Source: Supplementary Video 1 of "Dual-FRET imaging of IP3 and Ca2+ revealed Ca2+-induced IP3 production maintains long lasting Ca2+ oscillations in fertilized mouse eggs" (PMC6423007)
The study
The authors build new fluorescent sensors for the messenger IP3 (IRIS-2 family) and for calcium (DYC3.60), test them in HeLa cells, and use them to follow both signals together in mouse eggs at fertilization.

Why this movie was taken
It shows the two sensors imaged together in a mouse egg during in vitro fertilization. Eggs (ddY mice) were injected with cRNAs for both sensors, stained with HaloTag TMR ligand, freed of the zona pellucida and kept at 37 °C; sperm was added during imaging. Left panel: IRIS-2.3, labelled dR/R0, the relative change in EGFP/TMR emission ratio, which rises when IP3 binds. Right panel: DYC3.60, labelled dF/F0, the relative change in ECFP emission; its raw emission falls when calcium binds, and whether the display is inverted is not stated. Colours are pseudocolour; no colour scale, clock or scale bar is visible in the frames supplied. The frame interval and the moment of sperm addition are not stated for this movie.

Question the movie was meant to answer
Do the IP3 and calcium signals change in the egg around fertilization, and if so, when, where and how do they relate in time?

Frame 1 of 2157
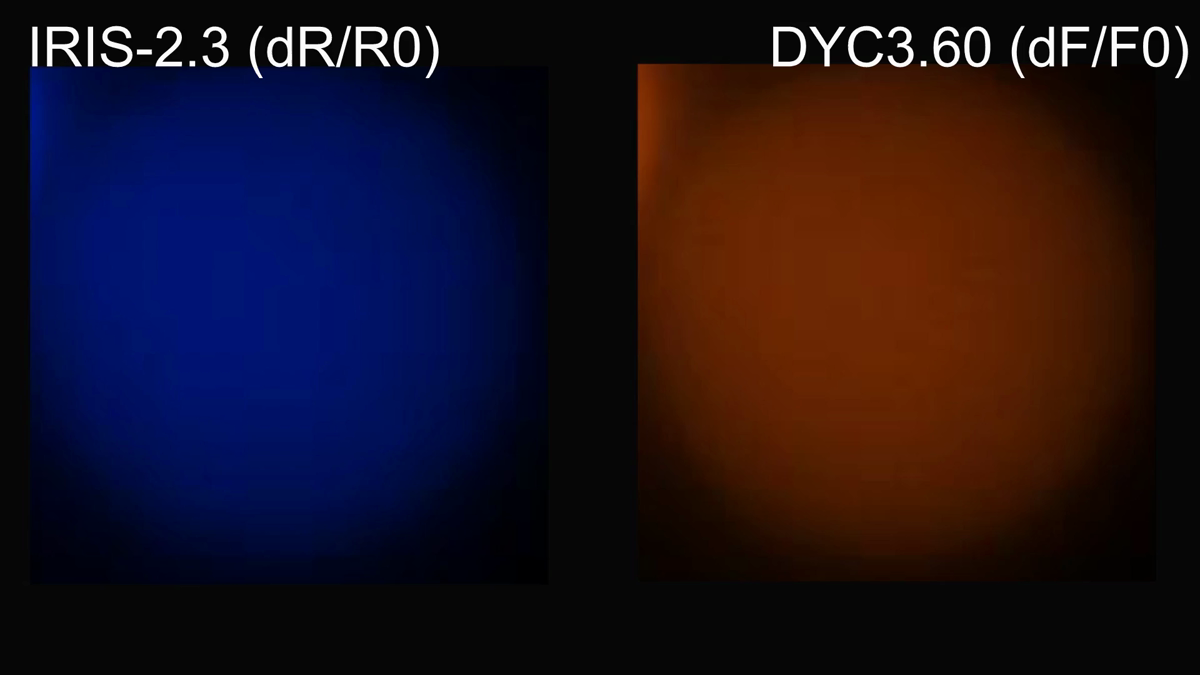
The egg in view is a mouse oocyte, presumably ovulated and arrested at metaphase II, waiting for a sperm to release it. From other work, the fusing sperm delivers phospholipase C zeta, which cleaves PIP2 in the egg to make IP3. IP3 opens type 1 IP3 receptors on the endoplasmic reticulum, and the store releases calcium in repeated spikes over hours. Those spikes drive cortical granule exocytosis and, through CaMKII and cyclin B destruction, exit from meiosis. Calcium may also stimulate the phospholipase, so IP3 could rise before each spike, with it, or build up slowly across many. Reading IRIS-2.3 and DYC3.60 in the same cytoplasm can separate these possibilities. Removing the zona lets sperm reach the membrane directly.

The egg appears to be at rest: both sensors give a smooth, low-contrast signal across the cell, with no wave, hot spot or gradient that would mark a sperm entry site. The fading toward the rim probably reflects the thinner edge of a sphere rather than less messenger there. A second signal at the field's edge is probably a neighbouring egg. One frame without a scale cannot prove rest, so I take this as the provisional baseline; no sperm can be seen.

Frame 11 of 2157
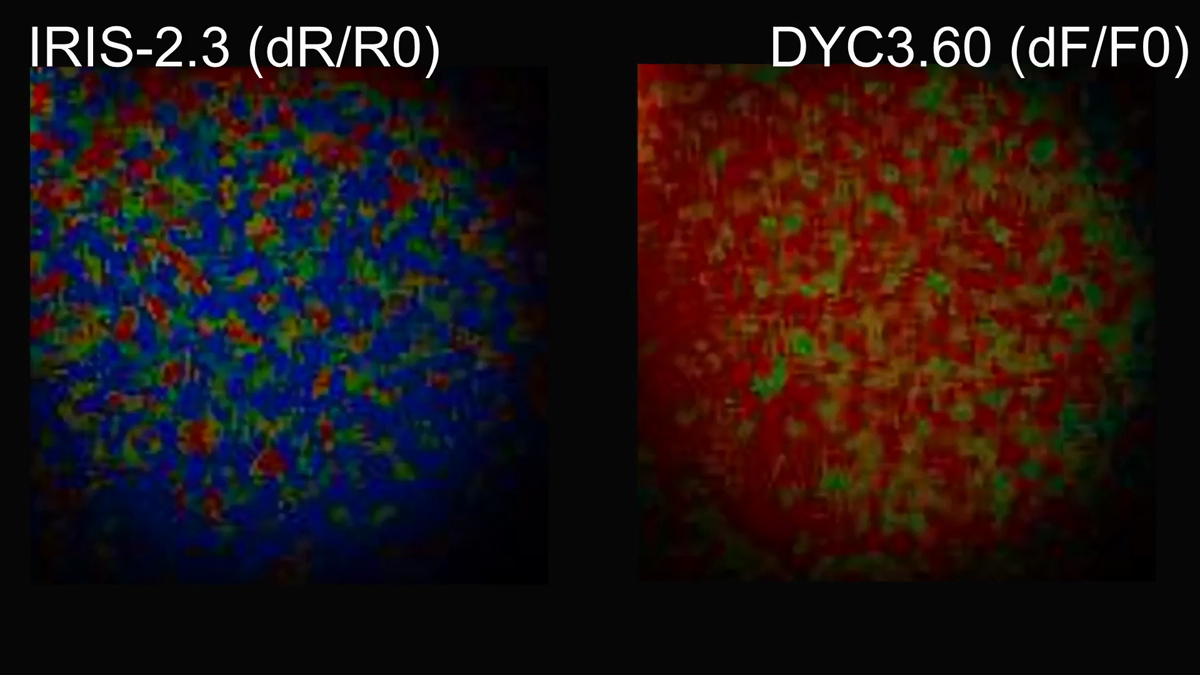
The egg is probably still waiting in metaphase II arrest: neither messenger shows a coordinated change here. Both sensors switch abruptly from a smooth field to a fine mottle across the whole cell, with no point of origin and no advancing front, unlike the calcium wave that in other work spreads from the sperm entry site. The patches are unlikely to be real IP3 or calcium microdomains. IP3 diffuses fast enough to blur such small islands within a fraction of a second, and the IRIS-2.3 and DYC3.60 patterns do not match. Noise in a near-zero relative change explains them better. DYC3.60 also differs mildly from one side of the egg to the other, but drift or uneven signal could cause that, so I do not read it as a calcium gradient.

This corrects my first note: that smooth frame was probably the reference compared with itself, so its evenness was no evidence of rest.

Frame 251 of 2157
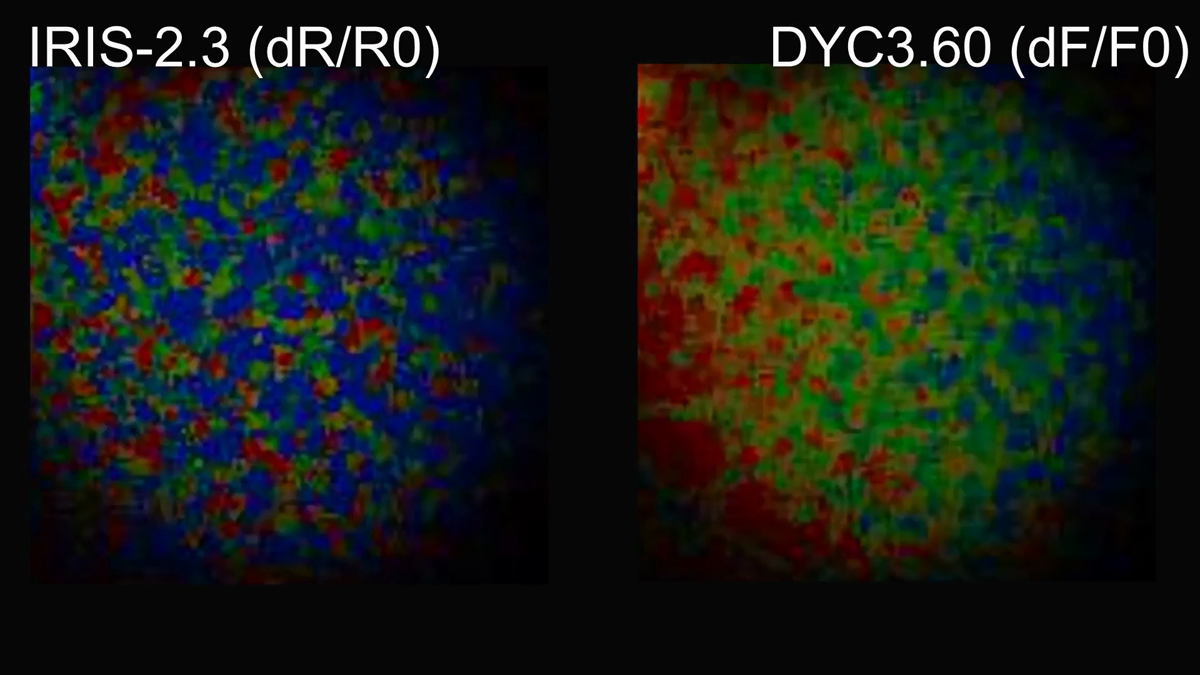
The egg may be starting its first calcium response. DYC3.60 stays at its mottled baseline through most of the interval, then by the latest frame it has shifted across the cell centre and far more on one flank, well beyond the earlier flicker. If the display is not inverted, this is falling ECFP emission, so calcium is rising. The graded pattern would fit a wave entering from that flank, with IP3 receptors releasing stored calcium and the calcium recruiting neighbouring receptors. However, no sperm and no moving front are visible.

A shift of the egg could also lower the signal on one flank and raise it on the other, as the opposite edge hints, though it explains the change at the centre less well. IRIS-2.3 shows no matching rise, and its ratio should partly cancel such a shift. If calcium is truly rising, any IP3 increase is still below IRIS-2.3's noise, which does not show that IP3 is absent. Whether the change spreads to the whole egg and then recovers should decide.

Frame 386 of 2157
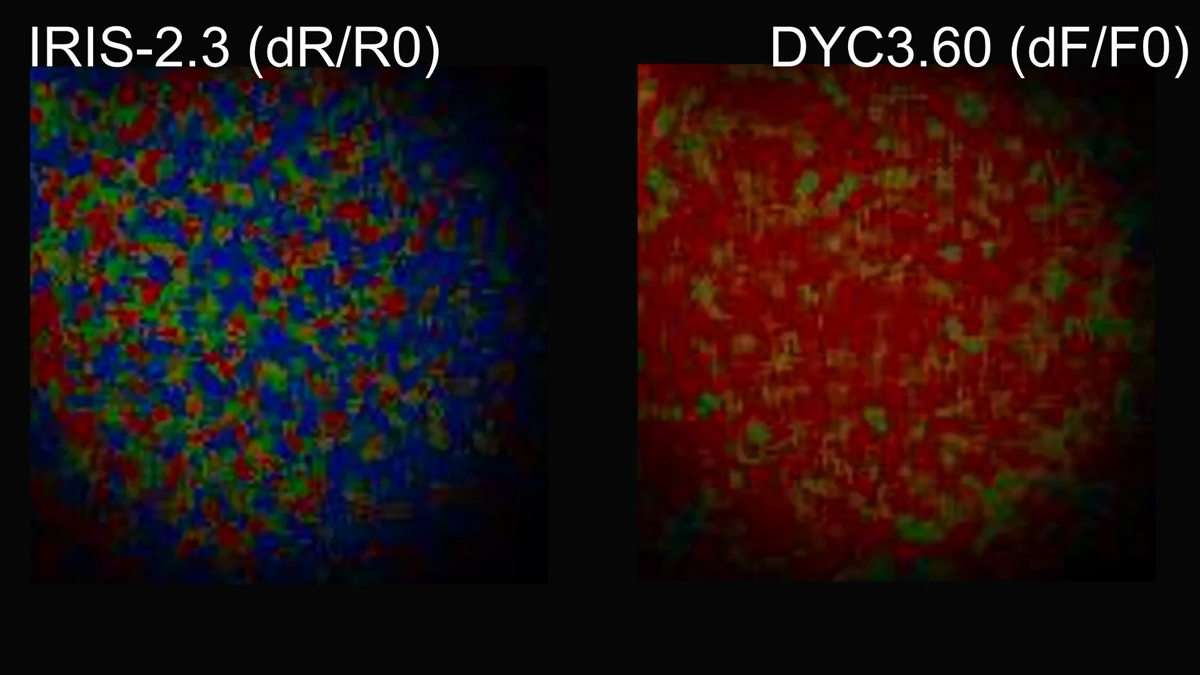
The egg has probably just completed its first calcium response, a long one with smaller oscillations riding on it. DYC3.60 goes on falling after the last note until nearly the whole egg is displaced around frame 301. It then recovers partway, dips again around 321, nearly regains rest at 333, and slips to an intermediate level. Between about 377 and 385 it returns abruptly, from centre to rim, to a level above where it started. With an uninverted display this is calcium rising, wavering and then being cleared below its original resting level. In other mouse eggs the first transient is likewise long, carries smaller oscillations (PMC10741559), and leaves resting calcium lower than before (PMC10754276). A focus change explains such a sequence poorly.

The slow start, strongest on one flank, fits IP3 receptors being recruited outward from a local source, perhaps the sperm entry site, although no sperm is visible.

IRIS-2.3 shows no rise as calcium first climbs, then lifts modestly from about frame 285 to 305 and stays higher. IP3 therefore becomes detectable only after calcium is high. A small early IP3 rise could have opened the receptors below the sensor's noise, with calcium-stimulated phospholipase C adding more later.

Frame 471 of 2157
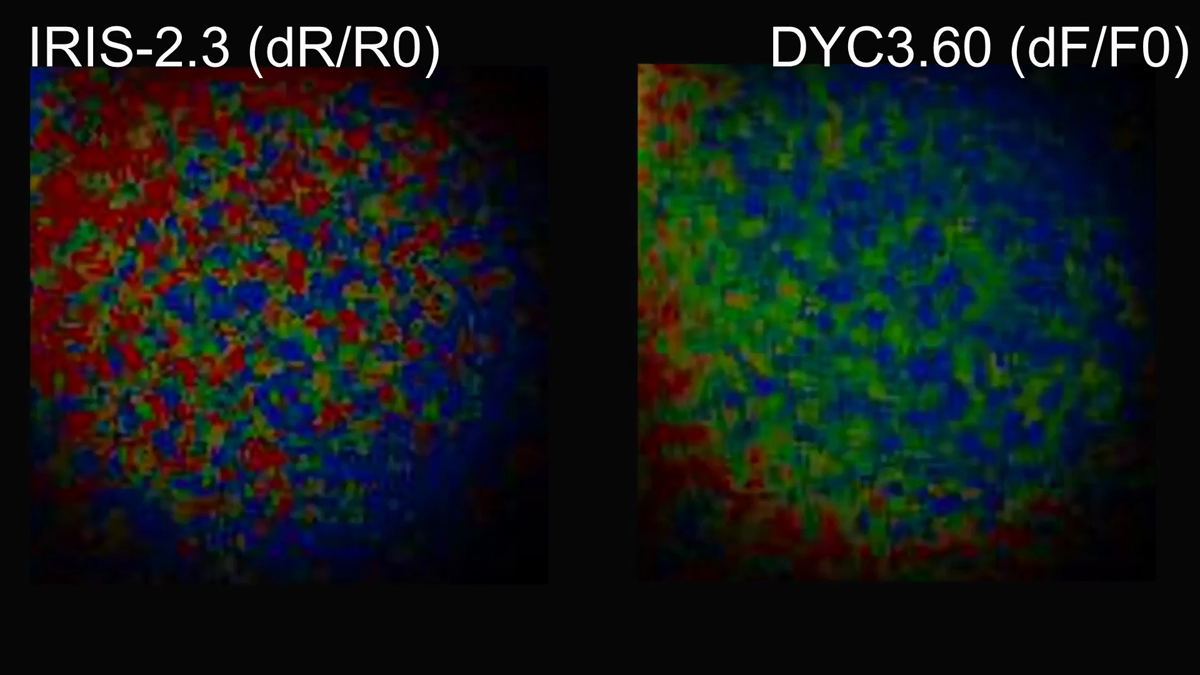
The egg is probably firing its second calcium spike. DYC3.60 holds its recovered level for most of the interval, then drops across nearly the whole cell within one sampled step of about four frames. A front is caught at 469: the centre and the flank where the first response began are already fully displaced, while the opposite flank is still near rest. Release is therefore travelling across the egg as a wave, as expected when IP3 receptors fire regeneratively and calcium recruits the next stretch of endoplasmic reticulum. In other work the first wave starts at sperm fusion and later ones cross faster (PMC10741559). A second start on the same side would fit a source of phospholipase C zeta that is still local, but that is a guess.

This upstroke is far quicker than the first, so the cytoplasm has become more excitable.

IRIS-2.3 creeps up slightly before the drop, and patches on the last flank brighten at it, but the egg-wide change is barely above noise. IP3 may be accumulating without a clear pulse, and the sampling cannot say which messenger led.

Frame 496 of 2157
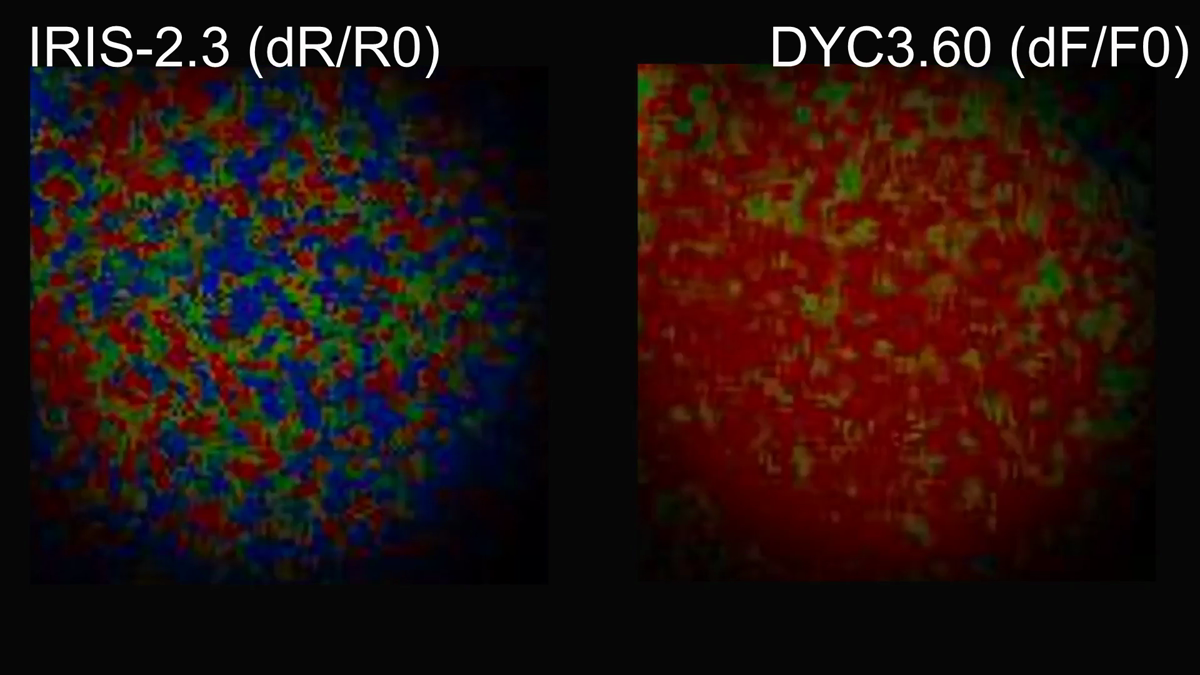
The egg has probably just finished its second calcium spike, with stored calcium pumped back into the endoplasmic reticulum and out across the plasma membrane. DYC3.60 stays displaced, wavers, creeps slightly back, then returns across almost the whole egg in one sampled step to the level it held before the drop. With an uninverted display, ECFP emission has recovered. In other work, mouse egg spikes often end this way, with a sloping plateau and an abrupt fall as IP3 receptors close and clearance wins. The first response ended with the same kind of step.

This spike lasts about 28 frames, against roughly 136 for the first. The egg has moved from one prolonged discharge to a short, self-terminating one, perhaps because release now starts everywhere almost at once and its negative feedback also acts together.

IRIS-2.3 is at most slightly raised and shows no fall to match the recovery. Any IP3 pulse in this spike is therefore too small to resolve, although the sensor sits above its level before the first response.

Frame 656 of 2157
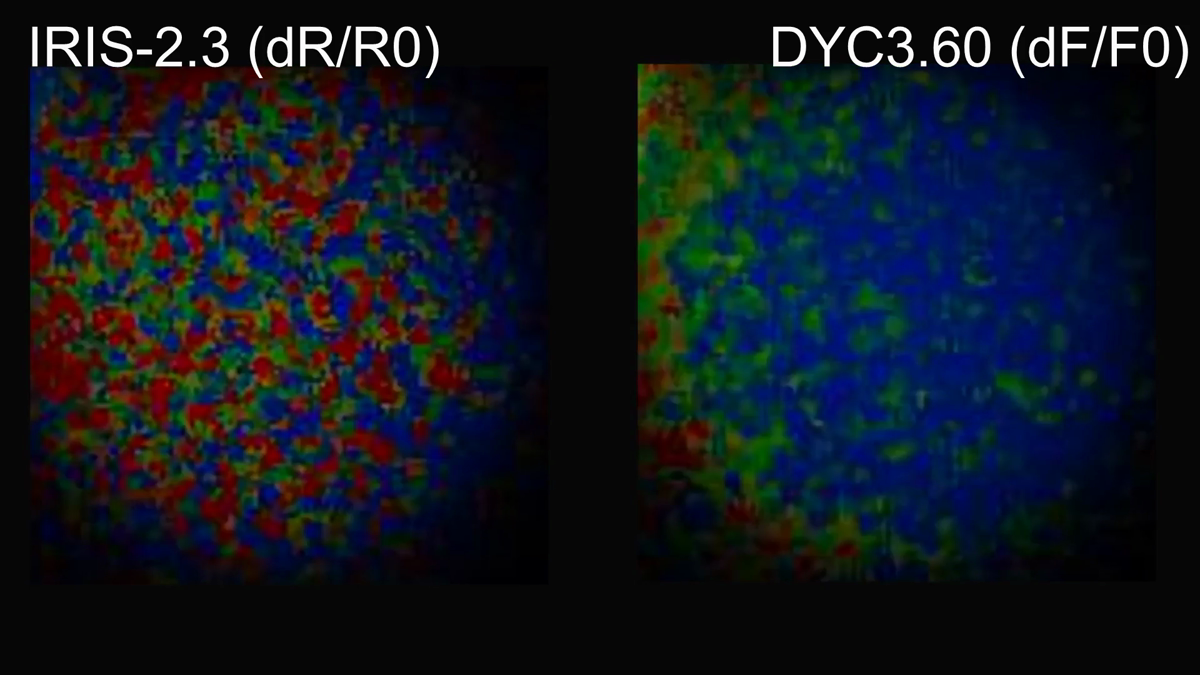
The egg is probably firing its third calcium spike, so it is now a repeating oscillator. DYC3.60 returns close to rest after the second spike, then loosens slowly through the whole pause before dropping across nearly the entire egg in one sampled step. With an uninverted display the slow loosening is resting calcium creeping up, a likely pacemaker. It is steeper than the drift before the first response, so bleaching alone explains it poorly. In other work a gradual cytosolic rise between spikes, rather than store refilling alone, seems to set the pace in mouse eggs (PMC5891639). The drop is then regenerative release through IP3 receptors. By the first displaced sample even the flank that lagged last time has responded, so the wave crossed between samples.

IRIS-2.3 stays level through the pause at a height above its start, then lifts modestly for a sample or so with the drop. Calcium-stimulated phospholipase C could be adding a little IP3, but this pulse is near the noise and gives no order.

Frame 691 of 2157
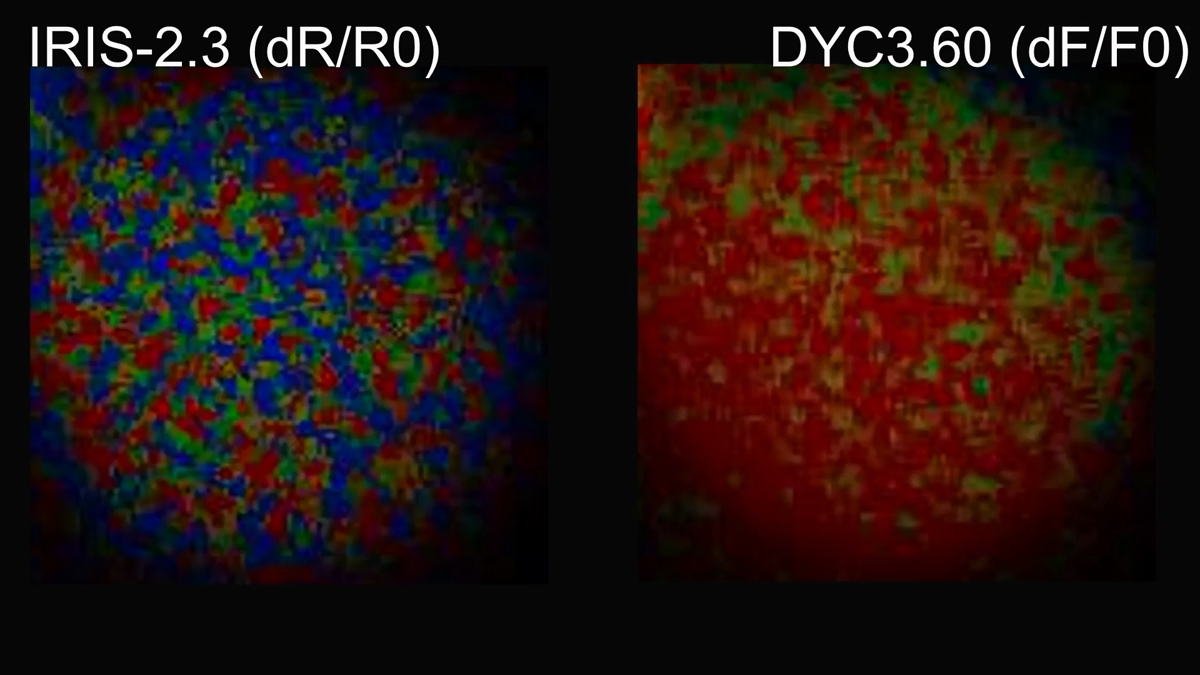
The egg is probably ending its third calcium spike, returning calcium to the endoplasmic reticulum and exporting it across the plasma membrane. After the drop, DYC3.60 creeps back across the cell, then recovers in one abrupt step over nearly the whole egg and holds. This repeats the second spike's course over a similar time, about 32 frames, between much longer level stretches. The slow creep suggests that release through IP3 receptors still partly offsets clearance; the sudden step suggests that release then shuts off. DYC3.60 returns above its late-pause level, so calcium starts the next pause lower than it ended the last, and the pacemaker creep is reset.

IRIS-2.3 is slightly raised late in the spike and settles at about the step when DYC3.60 recovers. IP3 may therefore follow calcium down as calcium-stimulated phospholipase C slows and IP3 is metabolised, but the change is close to the noise and hides any short lag. A simple loss of ECFP light leaking into the EGFP channel would lower IRIS-2.3 during the spike, not raise it.

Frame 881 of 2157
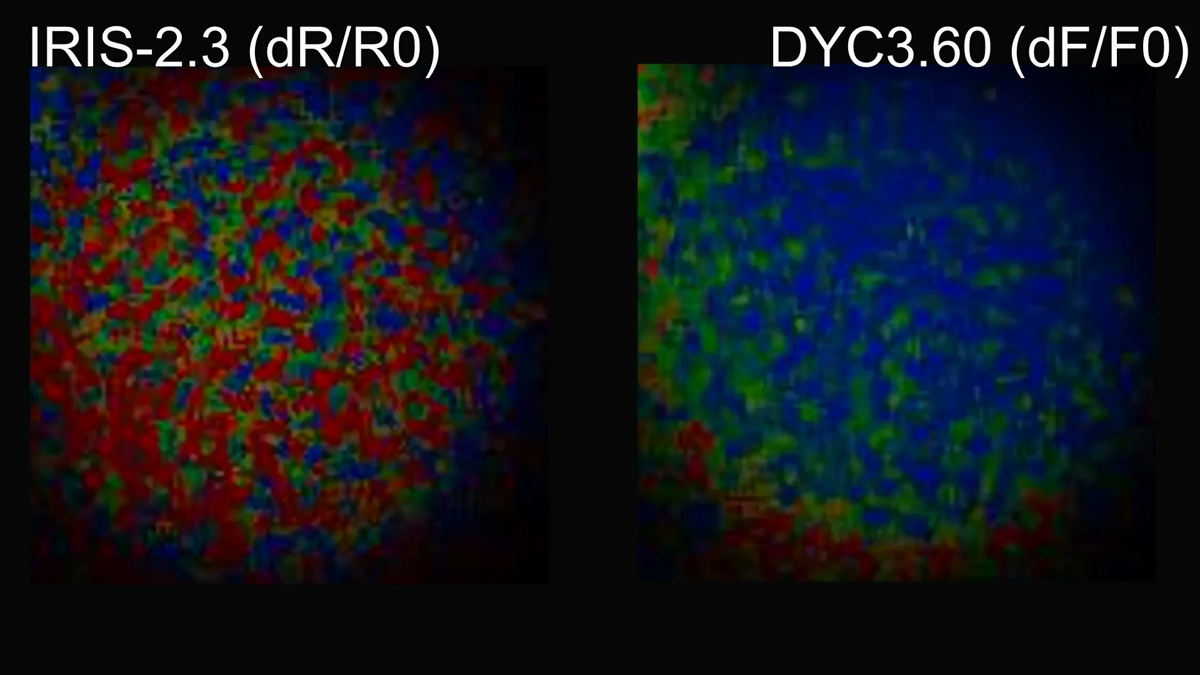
The egg is probably firing its fourth calcium spike. DYC3.60 loosens gradually through the pause, as it did before the third, then drops across nearly the whole egg. The repeat after a reset makes a slow pacemaker rise in calcium the best reading, because bleaching would not reset after each spike. The wave's beginning is caught at 869: calcium is rising only at the rim and flank where the first two responses also started, and by the next sample nearly the whole egg has followed. That flank therefore seems to be a favoured start site so far, perhaps near the sperm or in especially excitable cortex. The part of the egg ahead of the front briefly shifts the other way, which may be movement and is unlikely to be calcium falling.

IRIS-2.3 is unchanged while the front is at the rim, then rises over the following samples, now over much of the egg. Here detectable IP3 comes with or after calcium, as expected if calcium stimulates phospholipase C. The flank with the densest IRIS-2.3 signal was already higher in the pause, so its brightness is a standing offset, not local IP3 production.

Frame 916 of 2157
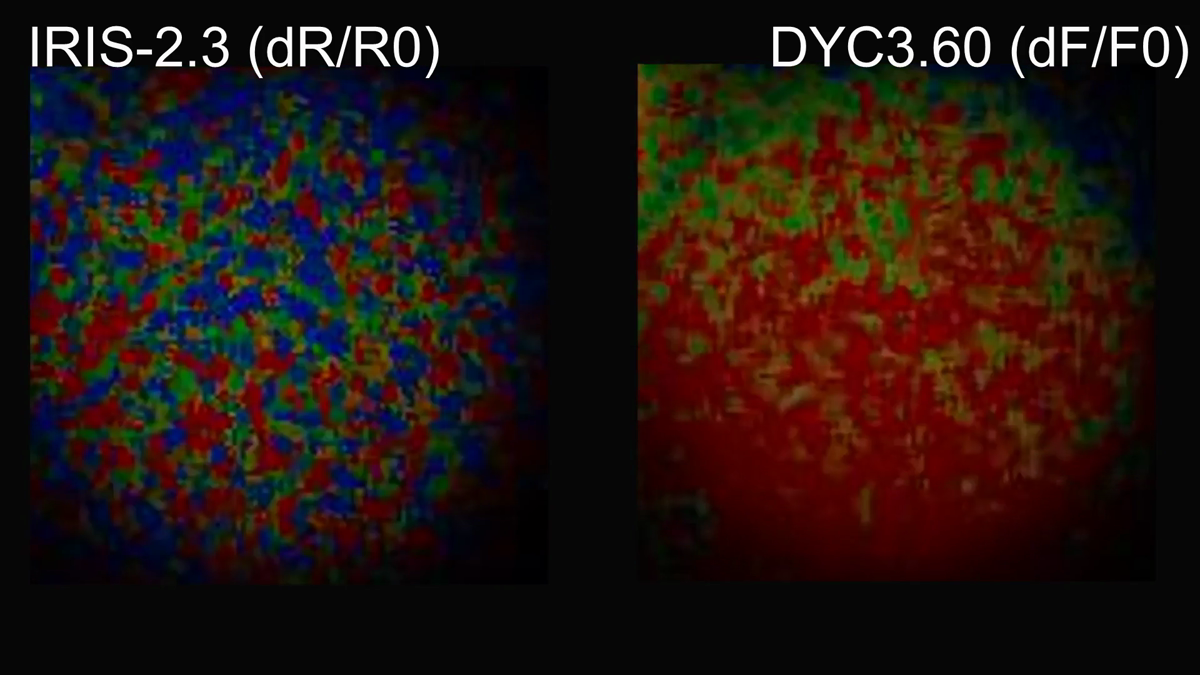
The egg is probably ending its fourth calcium spike, clearing calcium faster than its IP3 receptors now release it. DYC3.60 climbs slowly and patchily across the cell, moves further toward rest, then recovers most of the way in one sampled step and holds. The spike repeats the third's course and brief duration. The accelerating recovery suggests a positive feedback running in reverse: as calcium drops and stores empty, the receptors lose the calcium that helps keep them open. Without a scale, a clipped display could exaggerate the sharpness. No front of recovery is resolved.

IRIS-2.3 is highest about three samples after DYC3.60's drop, when calcium is already past its peak. It then falls through the slow phase and the final step, and ends slightly above where it began. That fits calcium-stimulated phospholipase C making IP3 while calcium is high, followed by slower removal by enzymes, though slow sensor unbinding could also delay the peak. This is the first spike in which the IP3 pulse stands clear of the noise, so the link to calcium is firmer than before, though spike-linked movement could still contribute.

